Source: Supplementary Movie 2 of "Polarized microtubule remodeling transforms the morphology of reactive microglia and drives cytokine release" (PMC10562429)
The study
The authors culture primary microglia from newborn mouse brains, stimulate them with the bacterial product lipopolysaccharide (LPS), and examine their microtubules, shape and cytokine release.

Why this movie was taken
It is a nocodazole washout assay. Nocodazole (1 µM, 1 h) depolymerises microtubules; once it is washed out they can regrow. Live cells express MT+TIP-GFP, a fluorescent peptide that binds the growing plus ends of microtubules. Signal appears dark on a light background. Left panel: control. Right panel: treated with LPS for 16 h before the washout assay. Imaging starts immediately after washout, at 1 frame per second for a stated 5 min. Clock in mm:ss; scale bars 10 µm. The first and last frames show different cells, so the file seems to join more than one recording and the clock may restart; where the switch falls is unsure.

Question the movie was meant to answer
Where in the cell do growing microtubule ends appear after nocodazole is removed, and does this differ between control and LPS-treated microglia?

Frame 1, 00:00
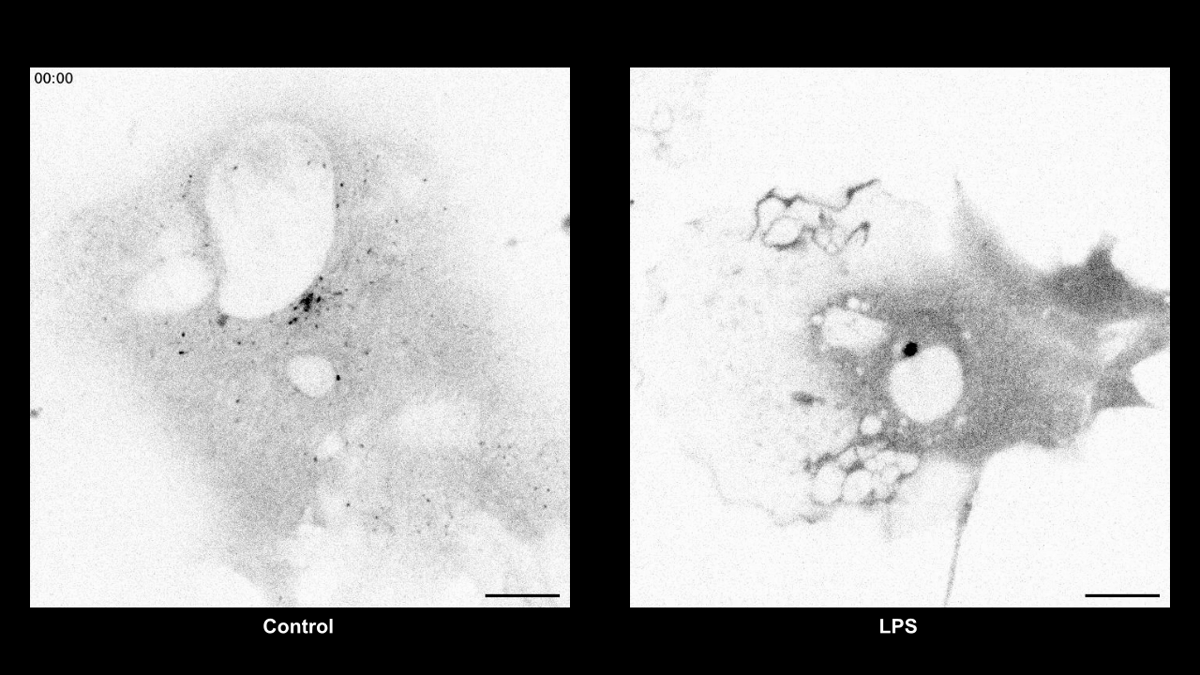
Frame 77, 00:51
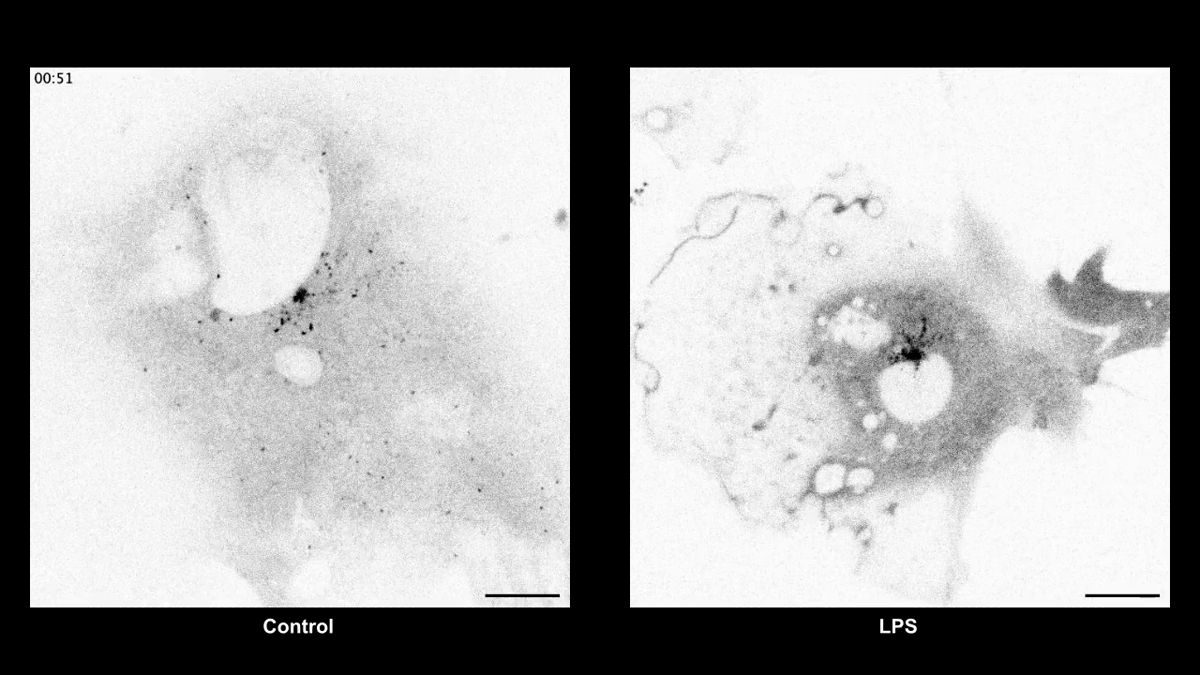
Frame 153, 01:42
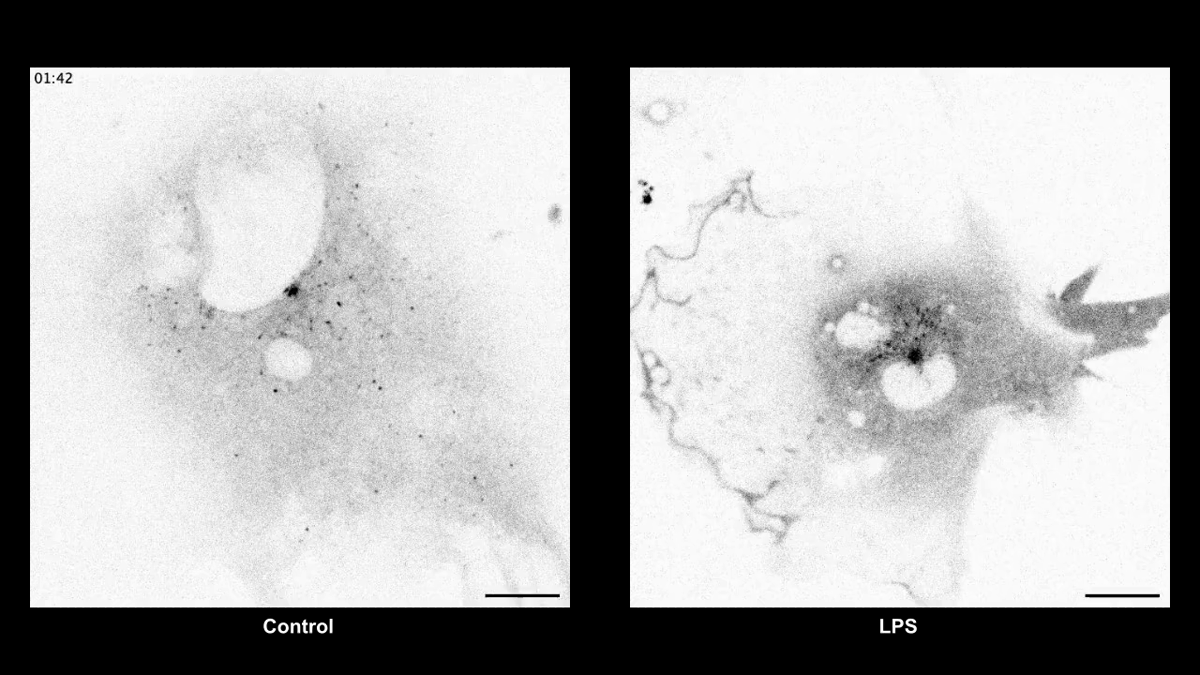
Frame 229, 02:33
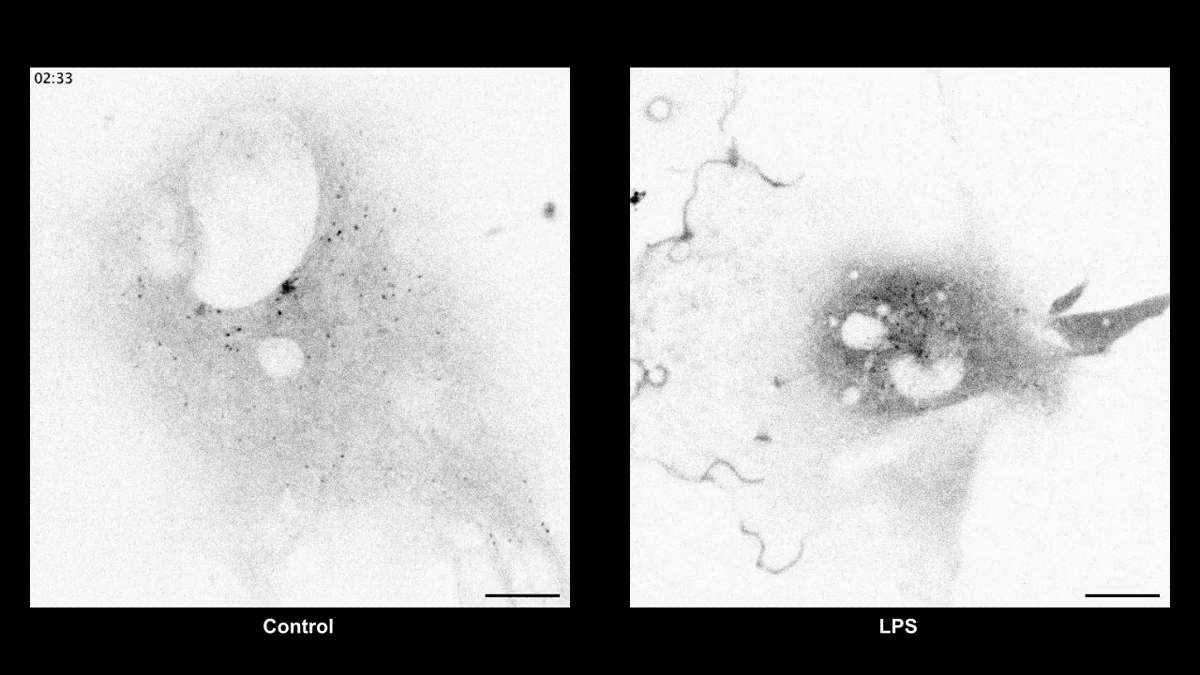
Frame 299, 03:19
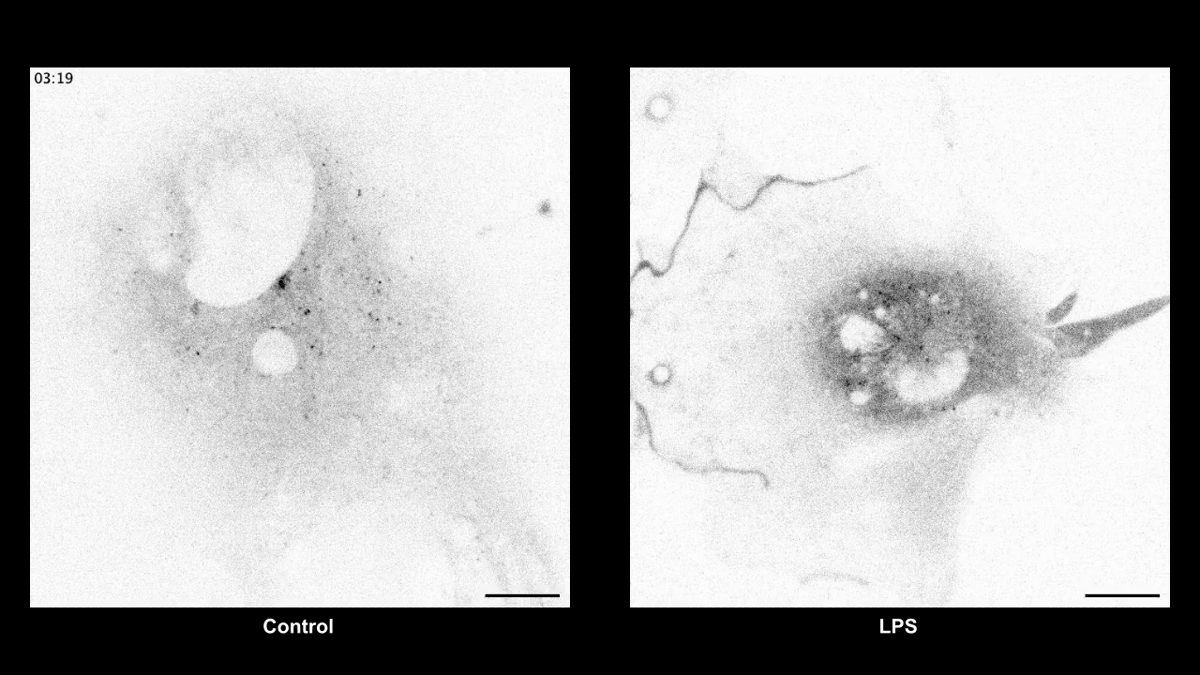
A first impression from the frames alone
The compartment is dented exactly where the aster grows, turning from round to crescent in about 2-3 min. Seen: the compartment is nearly round at 00:00, notched at the focus by about 00:46-00:56, kidney-shaped by 01:43 and crescent-shaped by 02:33-03:19, while small neighbouring vacuoles do not take on this shape. The notch stays centred on the point where the strings of growing ends converge. Established: microtubules and dynein can deform nuclei, and monocyte-lineage cells often place the centrosome in a nuclear indentation. Inference: the new aster, or motors on it, may be indenting the nucleus, so nuclear shape in an activated microglial cell could be set within minutes of centrosomal nucleation. A focal shift, or cell-body contraction at the same time, could contribute.

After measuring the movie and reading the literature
One microglial nucleus notches beside regrowing microtubules
In 1 of 4 filmed microglia, the probable nucleus shows a notch deepening from about 0.6 to 1.9 µm within a minute exactly where microtubules regrow, but the bright aster covers most of that notch early on, and the later crescent comes with cell retraction and a focus change.

What cannot be tested comes first: there is no DNA dye, z-stack, nocodazole-kept-on, dynein or myosin control, so no cause can be shown. The effect is in 1 of 4 cells (1 of 2 LPS, 0 of 2 control).

After nocodazole is washed out, microtubules regrow from the centrosome. In the first LPS cell the bright focus lies against a 10 µm pale compartment, probably the nucleus. The first reader saw it go from round to crescent and proposed that the aster dents it.

The notch is really in the pixels. It was 0.6 µm deep at frame 1, reached 1.9 µm by 53 s, then held near 2 µm. The rise survives three thresholds and a second segmentation. It points at the focus, drifting about 20 degrees only late. The focus advances about 0.75 µm while the far nuclear edge stays still, and nearby edges stay sharp until 64-70 s.

A serious limit appeared on checking. From 5 to 80 s the bright, growing aster covers 62-83% of the notch area. Part of the early notch may be aster signal over or under the nuclear rim. The notch persists once the aster has faded, but by then focus has changed. A dip measured against the two horns hardly changed.

The crescent is mostly another event. From 60 to 130 s the far edge moves in about 3 µm, in step with retraction of the lower cell margin. Vacuoles below blur while others sharpen, and a neighbouring vacuole halves in area. Later the focus backs away from the notch.

Other cells: no dent where the focus is remote (LPS cell 2); none where a sparse focus touches (control 1, 0.14-0.25 µm); control 2 has nuclear grooves from the start. In Supplementary Movie 1, not a washout, no progressive dent was seen.

The paper does not report or plot nuclear shape in this assay; Fig 4h, its washout figure, shows nuclei beside asters only. The nearest opened paper already proposed centrosomal envelope invagination by dynein on microtubules in HL-60 cells; neutrophil hypersegmentation also needs both. Against an easy causal reading, nocodazole alone increased invaginations in fibroblasts, and lamina distortion in fly stem cells outlasted aster activity.

Verdict: a notch at the aster, likely partly a real dent, in one cell; cause untested; the dramatic crescent is mainly retraction and focus. What is new is only a one-minute live time course in one microglial cell.

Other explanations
1. The enlarging aster covers the rim of an unchanged nucleus. For: blob covers 62-83% of notch area at 5-80 s and grows as the notch grows. Against: the focus centroid itself moves inward; the notch remains when the blob is gone (4% covered at 160 s). As the main source of the early deepening: about 25%.
2. Focal shift through a constant cup-shaped nucleus. For: blur of the vacuole pair at 72-112 s, grey shadow in the concavity after 180 s. Against: steady edge gradients up to 64-70 s. About 10% for A; major contributor to B.
3. Cell contraction pressing the nucleus on the centrosome. For: rho 0.92 of margin with far edge, nuclear translation about 1.3 µm leftward. Against: the margin was advancing (462->481 px) during 0-60 s. About 20% for A; likely for B.
4. Pre-existing indentation that reopens after nocodazole. For: 0.6 µm notch at frame 1. Compatible with A; about 40% as part of it.
5. Compartment is a vacuole. For: many pale vacuoles. Against: about 10 µm, one such body beside the focus. About 10%.

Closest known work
Nearest: PMC516025 (opened; HL-60 cells). Its working model has the nuclear envelope invaginating near the centrosome by dynein on microtubules; nocodazole blocks retinoic-acid lobulation; the centrosome is often surrounded by lobes. Same geometry and proposed force. Differs: fixed cells, days, granulocytes. What is left as new is only a live, roughly one-minute time course in one microglial cell after washout, with cause untested.
PMC8019731 (opened; neutrophils): microtubule dynamics and dynein needed for hypersegmentation. No live dent at washout.
PMC12174318 (opened; MEFs): microtubule-linked invaginations, but nocodazole itself increased them. Counts against a simple reading.
PMC11586520 (opened; fly stem cells): asters sit at distorted lamina, yet distortion stayed when aster activity was reduced. Counts against cause from co-location.
PMC12611788 (opened): microtubule forces damage lamin-deficient heart nuclei.
PMC9674339 (not opened): microglial centrosome and efferocytosis.
Work on microtubules shaping nuclei in early blood-cell differentiation is recalled from memory only; a check did not return it.

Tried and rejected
First segmentation began from too small a seed; redone. Whole-nucleus segmentation failed on control 1 and on the first frames of control 2; not used. A ray-and-chord measure missed the visible dent; dropped. A hull measure near the focus found it and was then used on control 1 (a check was a code error). The dip-versus-horns measure stayed near 1.0-1.5 µm, because the horns are at unequal heights: a measurement that did not support strong deepening. Lower-margin values before about 15 s are unreliable. Bottom-edge sharpness by profile was noisy. Blob area read zero at frame 1 because the tracked focus position was off there. 'Only when dense and touching' was withdrawn: 1 of 2 touching cells is too few.

